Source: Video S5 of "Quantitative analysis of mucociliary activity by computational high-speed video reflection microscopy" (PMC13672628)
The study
The authors grow human nasal epithelial cells at the air-liquid interface, film them with high-speed cameras, and use reflection microscopy of the mucus surface to measure collective ciliary activity.

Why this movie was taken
It is the animated version of a figure that images the same sample location in transmitted light (T) and reflected light (R). No fluorescent marker is used. Top row, left to right: original brightfield recording of cilia, the same after stabilisation and temporal filtering, and its down-sampled optical flow (arrows estimate local motion between frames). Bottom row: mean spatial autocorrelation of the optical flow (T), filtered reflection recording, and its mean spatial autocorrelation (R). In reflection, flat mucus surface looks bright and inclined surface dark. In the maps, red is positive and blue negative correlation; dashed lines mark the distance taken as wavelength. Scale bars 100 µm. Donor, frame rate and playback speed are not stated for this movie.

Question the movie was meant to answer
How does the spatial pattern of mucus surface movement compare with that of the cilia beneath it?

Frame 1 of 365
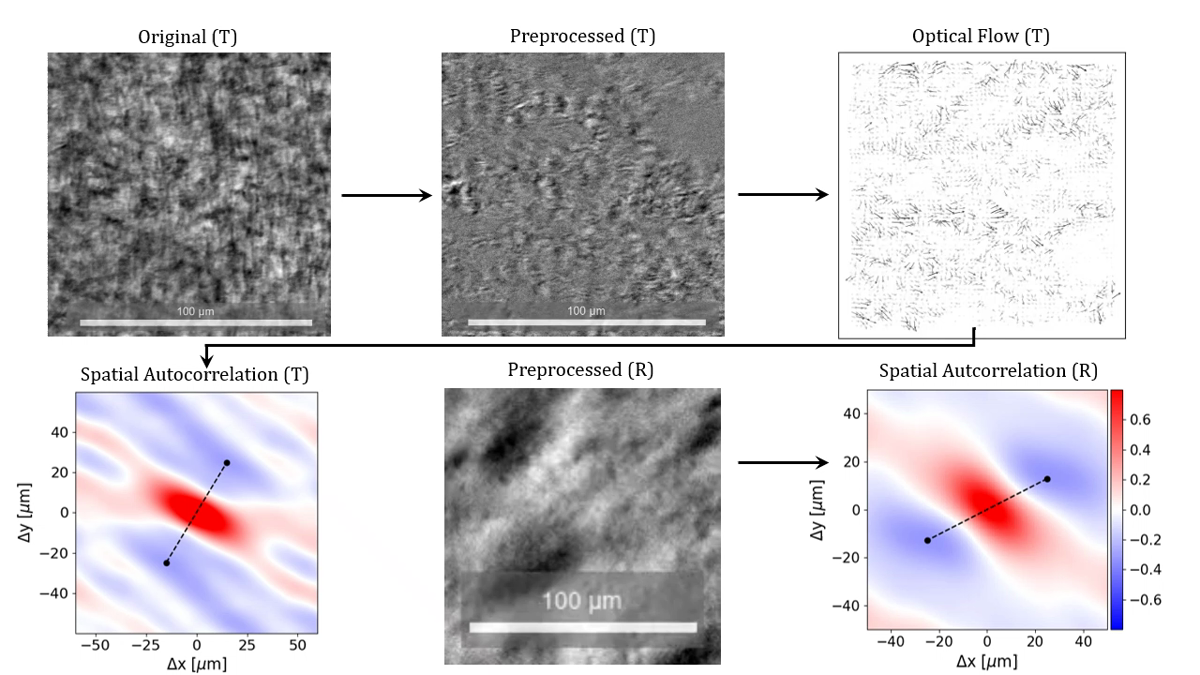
This is a human nasal epithelium at the air-liquid interface, where multiciliated cells sit among mucus-secreting cells. Each cilium bends as dynein motors slide its microtubule doublets; in airways generally, beating occurs in a thin watery layer and the tips push the overlying mucus. Neighbouring cilia, coupled largely through fluid, can beat with a small phase lag, producing metachronal waves. The experiment asks whether the mucus surface carries the spatial pattern of the cilia beneath it.

The cilia leave fine, patchy texture once static structure is filtered out, so most of the field moves. One smooth area at an edge of the field probably contains non-ciliated cells, or cilia that are still or moving too little to detect. I give the scattered flow arrows no weight yet, because an opening frame has no true predecessor from which to estimate motion. The mucus surface is tilted into broad, slanting bands tens of micrometres wide, spanning several cells, so it probably reports collective rather than single-cilium forcing.

The averaged maps show elongated correlation in both layers, with marked distances of about 58 µm for cilia and 56 µm for mucus. That match suggests mechanical coupling. The marked axes differ by roughly 30°, but the mucus map slants the opposite way to the mucus bands shown, so it is probably mirrored and this angle is unsafe. One frame cannot show wave travel or beat frequency.

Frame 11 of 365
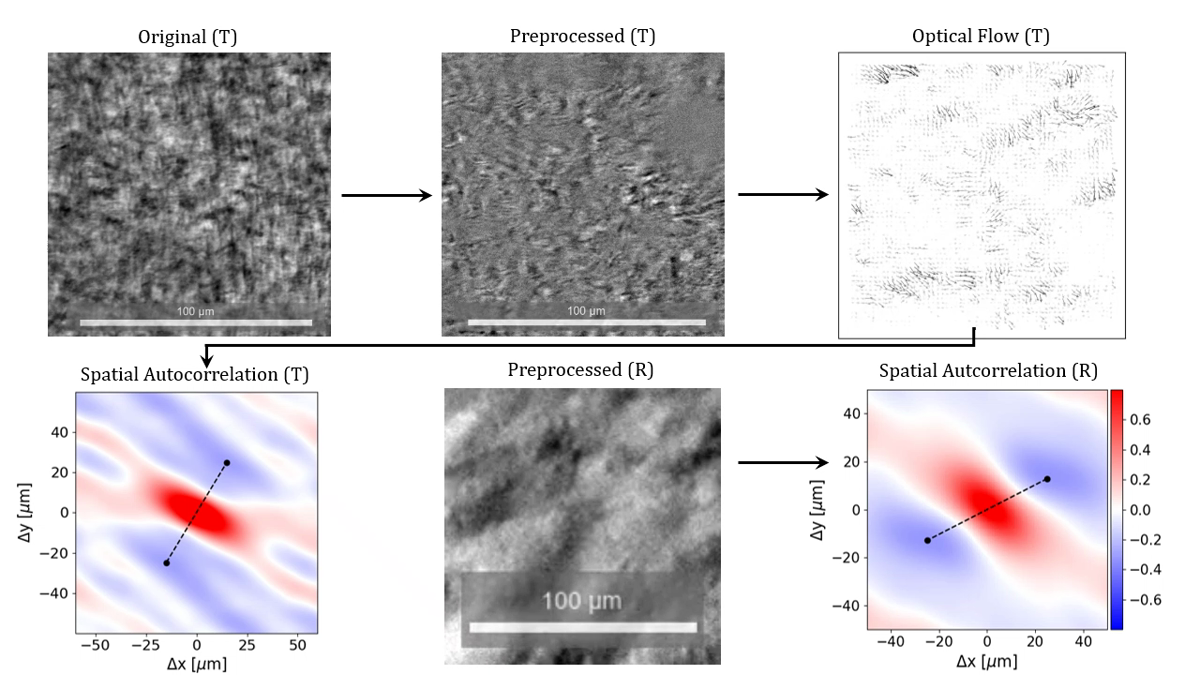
Different groups of ciliated cells take turns at moving fast, and the mucus above is being reshaped as they do so. A compact group at one edge leads, its activity then stretches along a strip, and smaller groups toward the far side speed up, while most of the middle moves slowly although those cells still show ciliary texture. Those cilia have probably not stopped: a cilium slows each time its stroke reverses, so neighbouring groups at different phases would look fast and slow in turn. The smooth area stays without texture, and flow is lowest at its top-to-bottom mirror position. The flow panel is therefore probably flipped vertically, and both views support a lack of detectable beating there rather than a brief pause.

In the mucus, one steep slope flattens while another lengthens obliquely and then weakens, as new slopes form between them. The relief is therefore moving, consistent with collective ciliary forcing, but this interval does not establish a steady wave direction. Either face of a ripple can look dark, so a new dark patch need not be a travelling crest. The correlation maps are unchanged, as expected for averages.

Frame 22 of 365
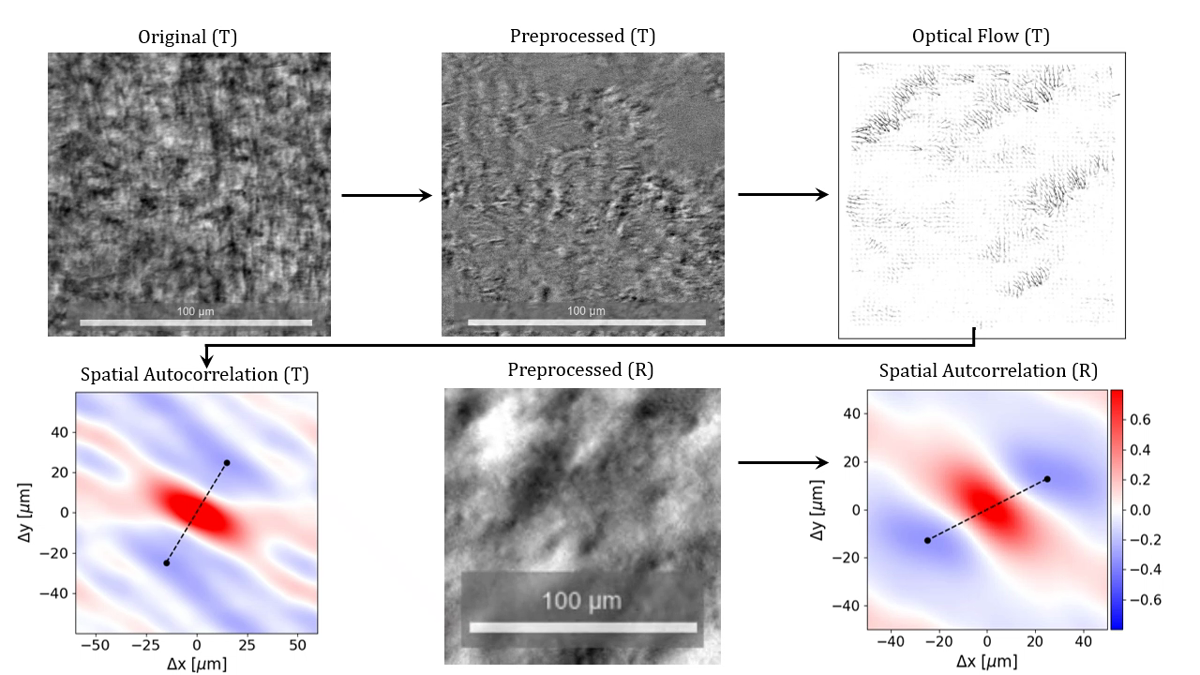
The ciliated cells now show their coordination more plainly: fast motion lines up in oblique bands crossing several cells, with nearly still strips between them. This supports metachronal coupling, with cells along a band sharing a similar phase and those across it lagging, though one interval does not fix the travel direction. The smooth area stays quiet: once the flow panel is flipped back, strong motion falls around it but not on it.

In the mucus, two steep patches join into one oblique slope roughly 60 µm long, which then fades from its lower end as a flatter area expands beside it. Rows of cilia acting together could tilt the surface in this way. Flipped back onto the cilia image, however, the ciliary bands slant the opposite way to the mucus slopes. The cilia map keeps the slant of the cilia image, whereas the mucus map mirrors the mucus image, so the two recordings may be mirrored relative to each other. Shared or opposed slant therefore cannot yet show whether mucus ridges follow the rows of cilia.

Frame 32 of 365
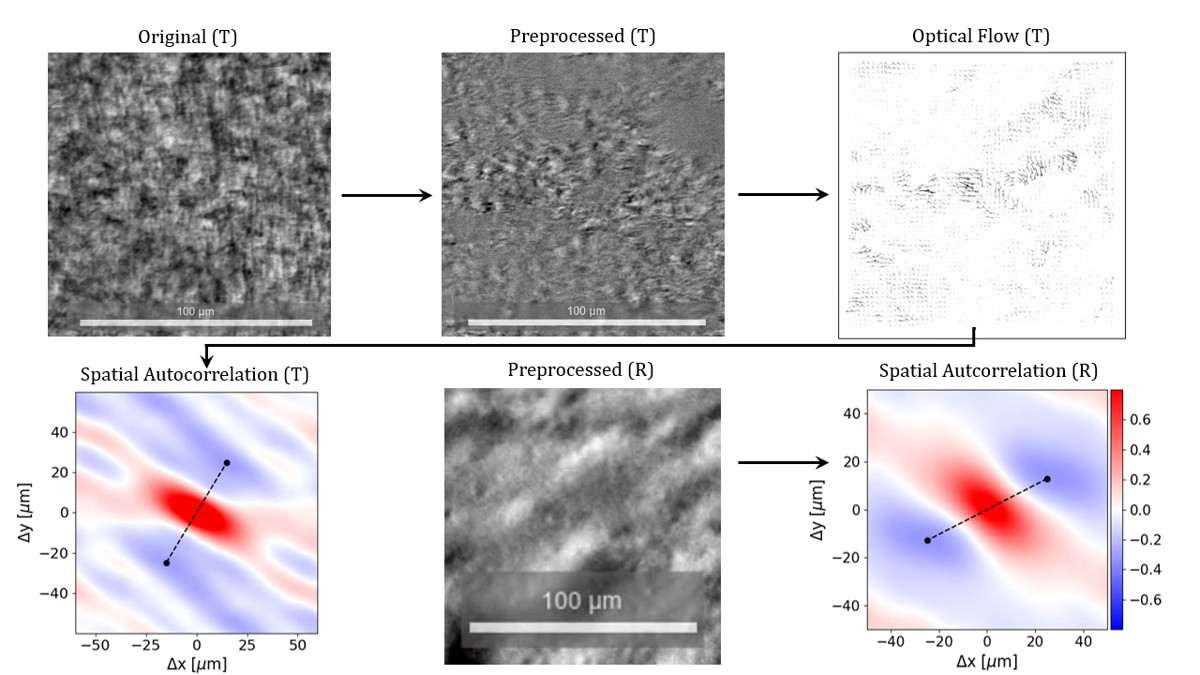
The ciliated cells pass activity from one set of bands to another, with a brief lull between. The oblique bands of fast motion weaken until most of the epithelium looks slow, then a new band builds across the middle, including cells on one side that had been nearly still. This fits groups reversing their strokes and then accelerating at different phases. On that side, weak fast motion shifts some 20 to 30 µm from near the edge toward the middle, which hints at a travelling wave; elsewhere the new band has not clearly slid out of an old one. Arrow strength alone cannot separate power from recovery strokes.

The mucus relief reorganises too: the long steep slope fades, the broad flat area beside it breaks up, and narrower parallel slopes form at a shallower slant. Ripple orientation therefore varies from moment to moment, and the averaged axis hides this. Collective forcing probably contributes, but mucus elasticity and surface tension could also reshape ripples. Whether both layers were filmed simultaneously is not stated, so I would not pair individual bands with individual slopes.

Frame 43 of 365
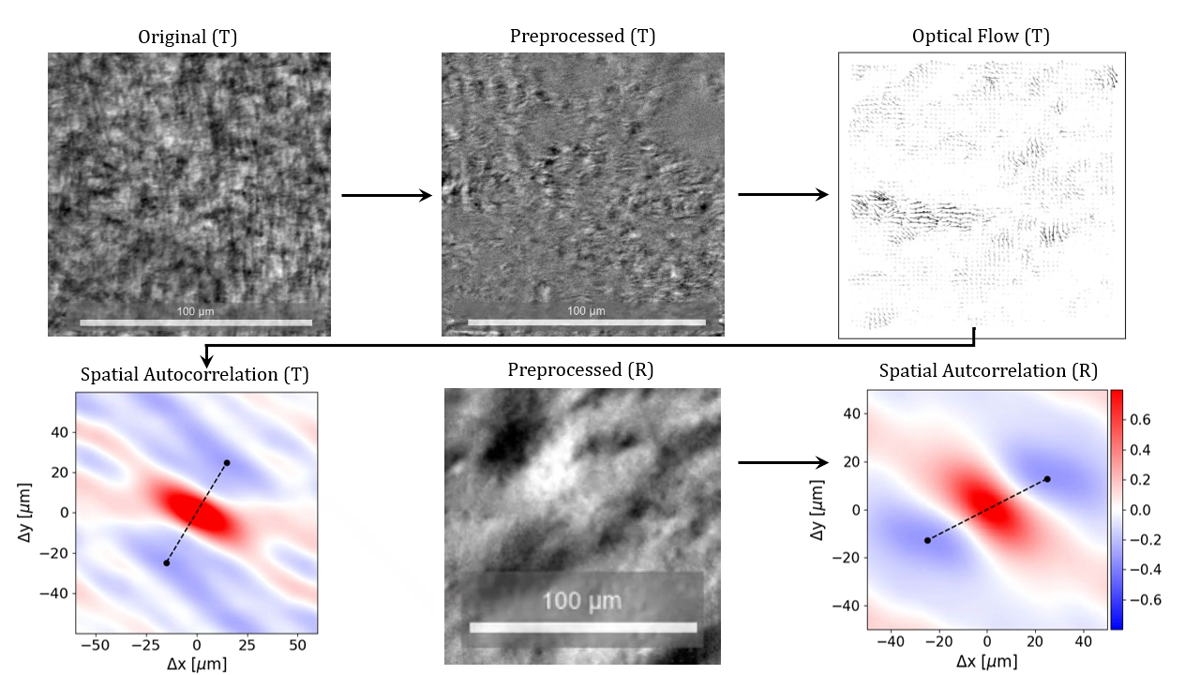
Ciliary activity passes to a neighbouring set of cells, and this time the recruitment has a visible order. The fast band across the middle breaks up as a compact group at one edge of the field, beside it, accelerates. The motion then spreads inward from this group to about the middle of the field. Cells along an active strip therefore need not share one phase, as I suggested earlier; a phase lag along the strip, probably from fluid coupling, would recruit them in turn. This is one spread, so it does not establish the overall wave direction.

In the mucus, the faint parallel ripples give way to stronger relief: a steep patch about 25 µm across deepens beside a flattening area, while a broken, oblique slope about 100 µm long develops nearby. The patch and flat area grow largely in place, then change little, which looks more like local heaving than a ripple passing through. Summed ciliary pushing could do this, as could overlapping surface ripples.

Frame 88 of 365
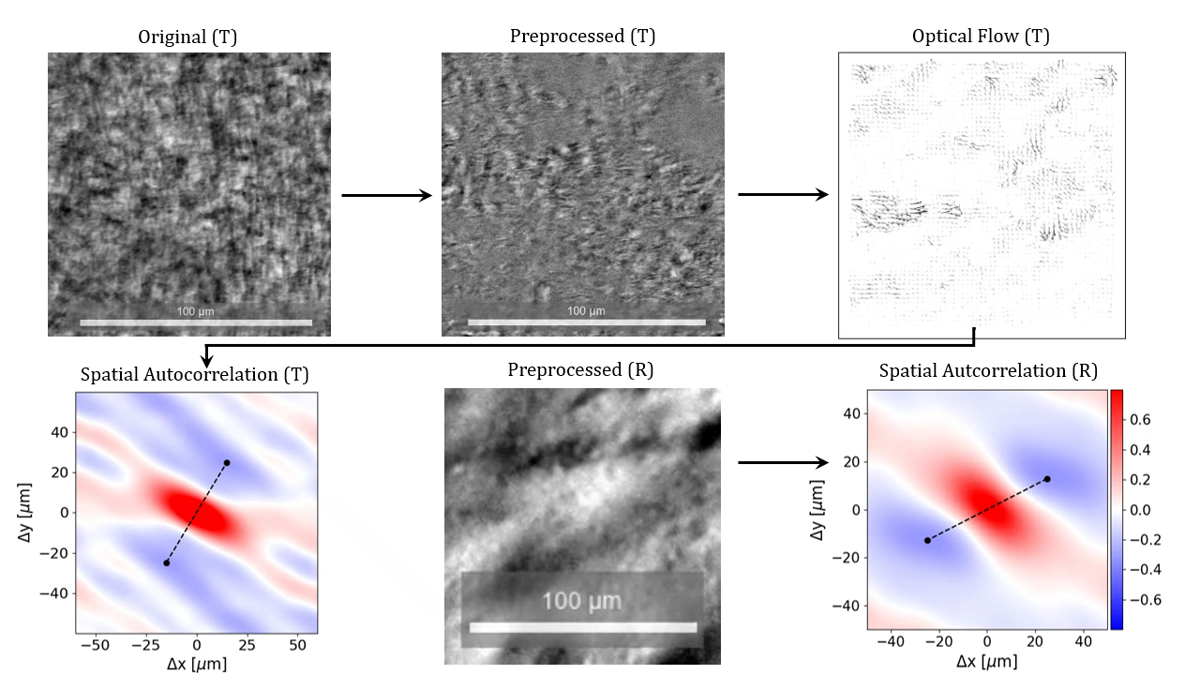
The ciliated cells have returned to a pattern close to the earlier one after about 45 frames, so this is probably one beat cycle with stable phase relationships. The compact group at the field edge is fast again, together with a smaller group beyond the middle, although its activity now spreads less far inward. Between these states, fast motion fades there and appears at one end of that side, then at the other end. From there it moves some 50 µm back to this group, a wave crossing the bands. At the first end and on the far side of the field, fast motion shifts the opposite way, so the ciliary waves have no single direction here.

The mucus relief cycles too, most nearly repeating after about 42 frames. A steep patch gives way to one some 30 µm nearer the middle, lengthens into an oblique slope and weakens as a new patch forms near the original place; flatter regions follow the same path. I called this local heaving, but a travelling ripple now fits better, moving across its own ridges. The similar recurrence times support forcing by the beat. Whether the layers share a direction cannot be read from panels that may be mirrored and may not be synchronous.

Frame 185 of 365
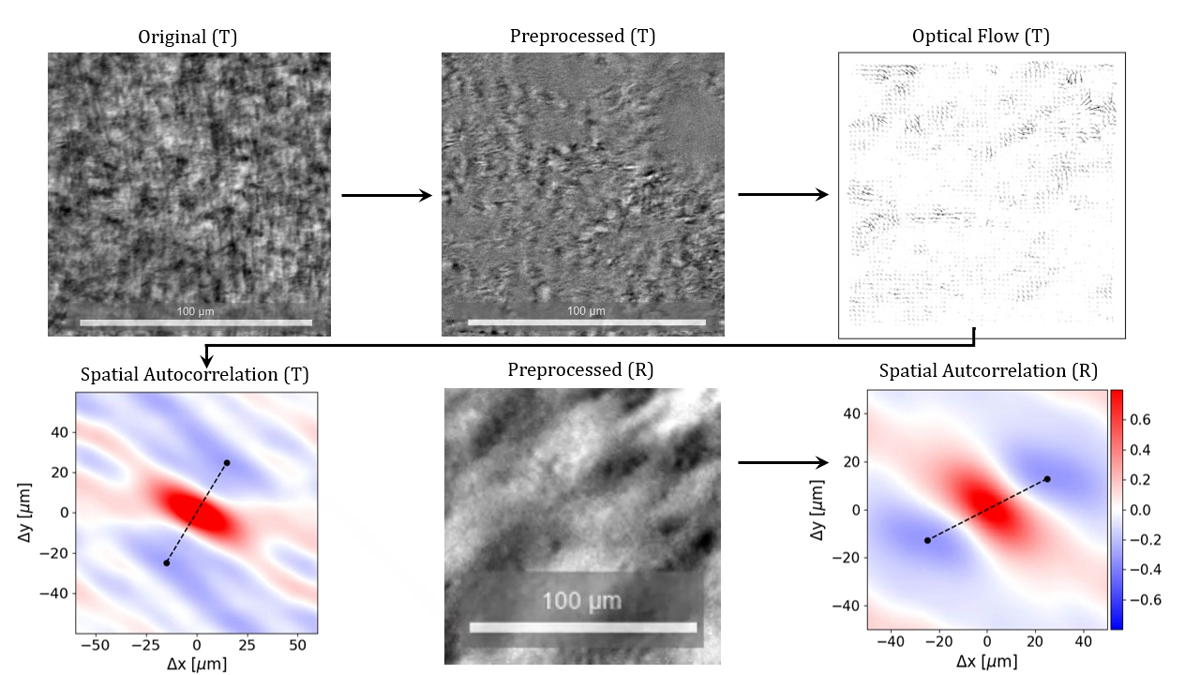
The epithelium holds the same working state over about two more cycles: the same groups of cells remain active, with no lasting loss of activity. The present slow, scattered motion is a lull within the cycle. Shortly before it, the compact group at the field edge accelerated again and activity spread inward to about the middle. A strip beside that group and a second group across the field then took over before motion faded. This repeat supports a stable phase lag along the strip, probably maintained by fluid coupling. The smooth area keeps little ciliary texture and, with the flow panel flipped back, little flow.

The mucus carries ripples across the field: a flat, bright face and the steep slope beside it cross roughly half of it before the slope weakens and breaks up. Nearly all of the rhythmic relief moves the same way, across its ridges, which supports a travelling surface wave. Late in the interval, one site that had alternated strongly between flat and steep becomes faint, although relief elsewhere stays strong; ripples may be overlapping there. The ciliary bands, by contrast, shift in different directions in different places, so the two layers have no common direction that I can name.

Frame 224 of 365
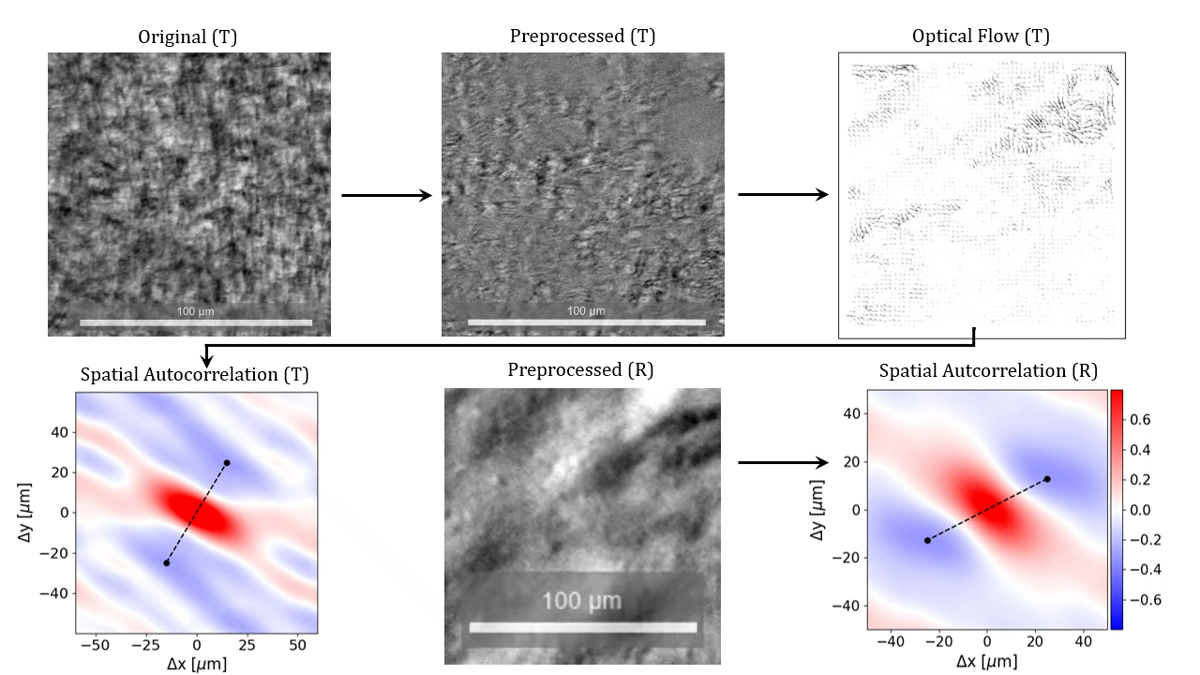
The epithelium stays in the same coordinated state, with no lasting gain or loss of ciliary activity. Fast motion again moves between groups, dropping to a few sparse patches before cells along an oblique strip accelerate. That strip now crosses nearly the whole field with a gap near its middle, so cells over roughly 100 µm are fast together. Fluid coupling could hold their phases close, although power and recovery strokes both look fast, so parts of the strip could also be half a beat apart. The gap may contain cells at stroke reversal or poorly coupled ones.

Flipped back onto the cilia image, the strip's strongest flow lies well away from the smooth area, which stays quiet.

The mucus also returns to an earlier form, a flat face beside a steep slope on the side it occupied before, after passing through weaker, broken relief. This recurrence supports sustained collective forcing, though the new slope is longer and more continuous, so the ripple is not copied exactly.

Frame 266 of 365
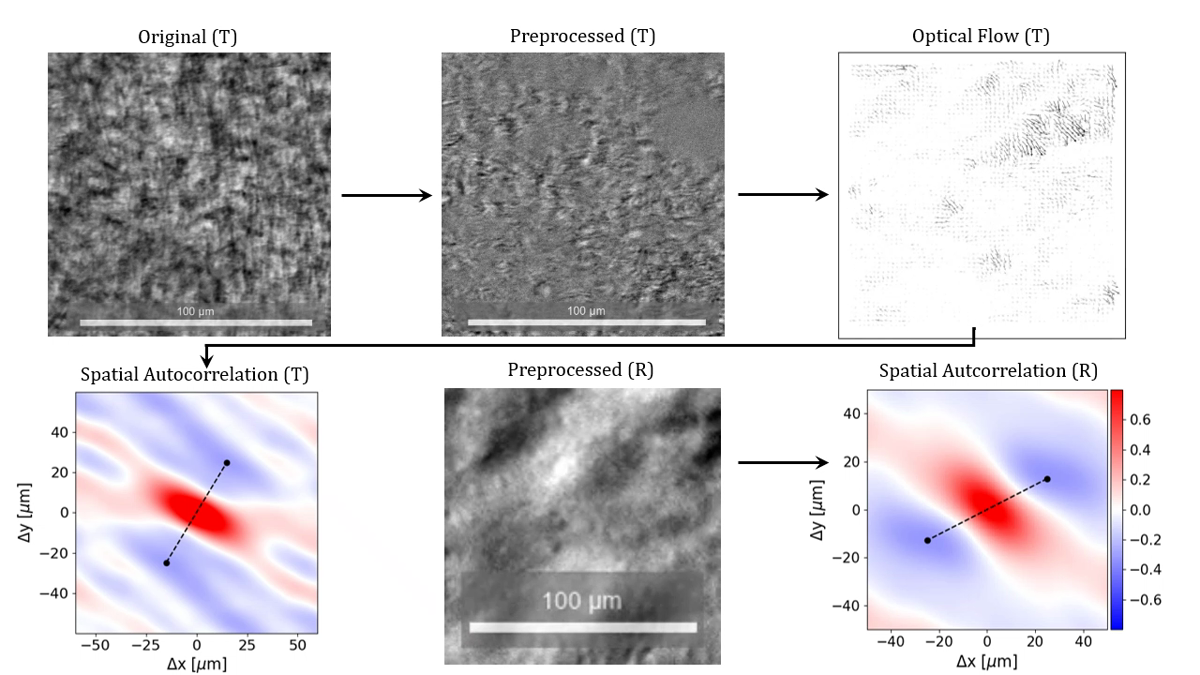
The ciliated epithelium keeps the same working state, with no lasting gain or loss of active cells. Between quieter moments, fast motion visits different groups and oblique strips, then returns to the group that dominated before. It is now more compact, and the strip across the opposite side has largely gone quiet. The recruitment order therefore looks stable, while the length of strip active at once varies, probably because fluid coupling holds phases only loosely.

The mucus relief weakens into finer, shallower ripples, then rebuilds an oblique flat face beside a steep slope. The present surface most resembles that of 42 frames ago, whereas the cilia most resemble their state 45 frames ago. A similar, stronger form also appeared early in this interval, while ciliary motion was thinly scattered, and now accompanies a fast group. Similar surface shapes thus occur with different ciliary patterns. That argues against a fixed pairing as displayed, through unsynchronised recordings or mucus that sums and delays forcing.

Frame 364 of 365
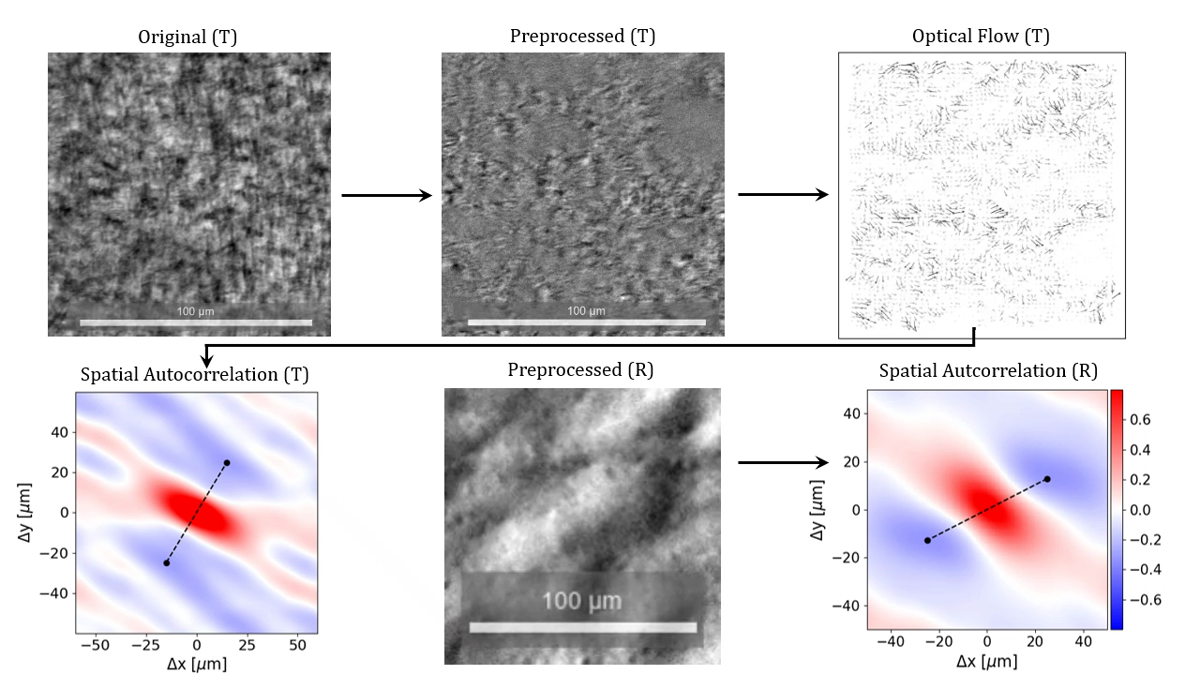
The ciliated epithelium keeps its coordination for about two more cycles, with no lasting loss of activity. Fast motion visits edge groups and oblique strips, returns to the group that led the previous note, fades, and reappears in several short strips just before the end. The last set of flow arrows copies the opening pattern exactly while the cilia image does not, so it marks the movie restarting and not a change in beating. The smooth area still lacks texture, and its cells are probably non-ciliated or have cilia that move too little to detect.

In the mucus, a flat face drifts from one corner toward the middle while steep slopes break up, then stretches into an oblique face beside a steep slope, closely repeating its form about 44 frames earlier. Most, but not all, of the rhythmic relief still moves across its ridges in one direction. This supports a recurring travelling ripple under collective forcing, with some alternation in place. Because the panels are flipped differently, slants and directions cannot be compared between layers, so similar spacing, about 58 and 56 µm, remains the firmer link.

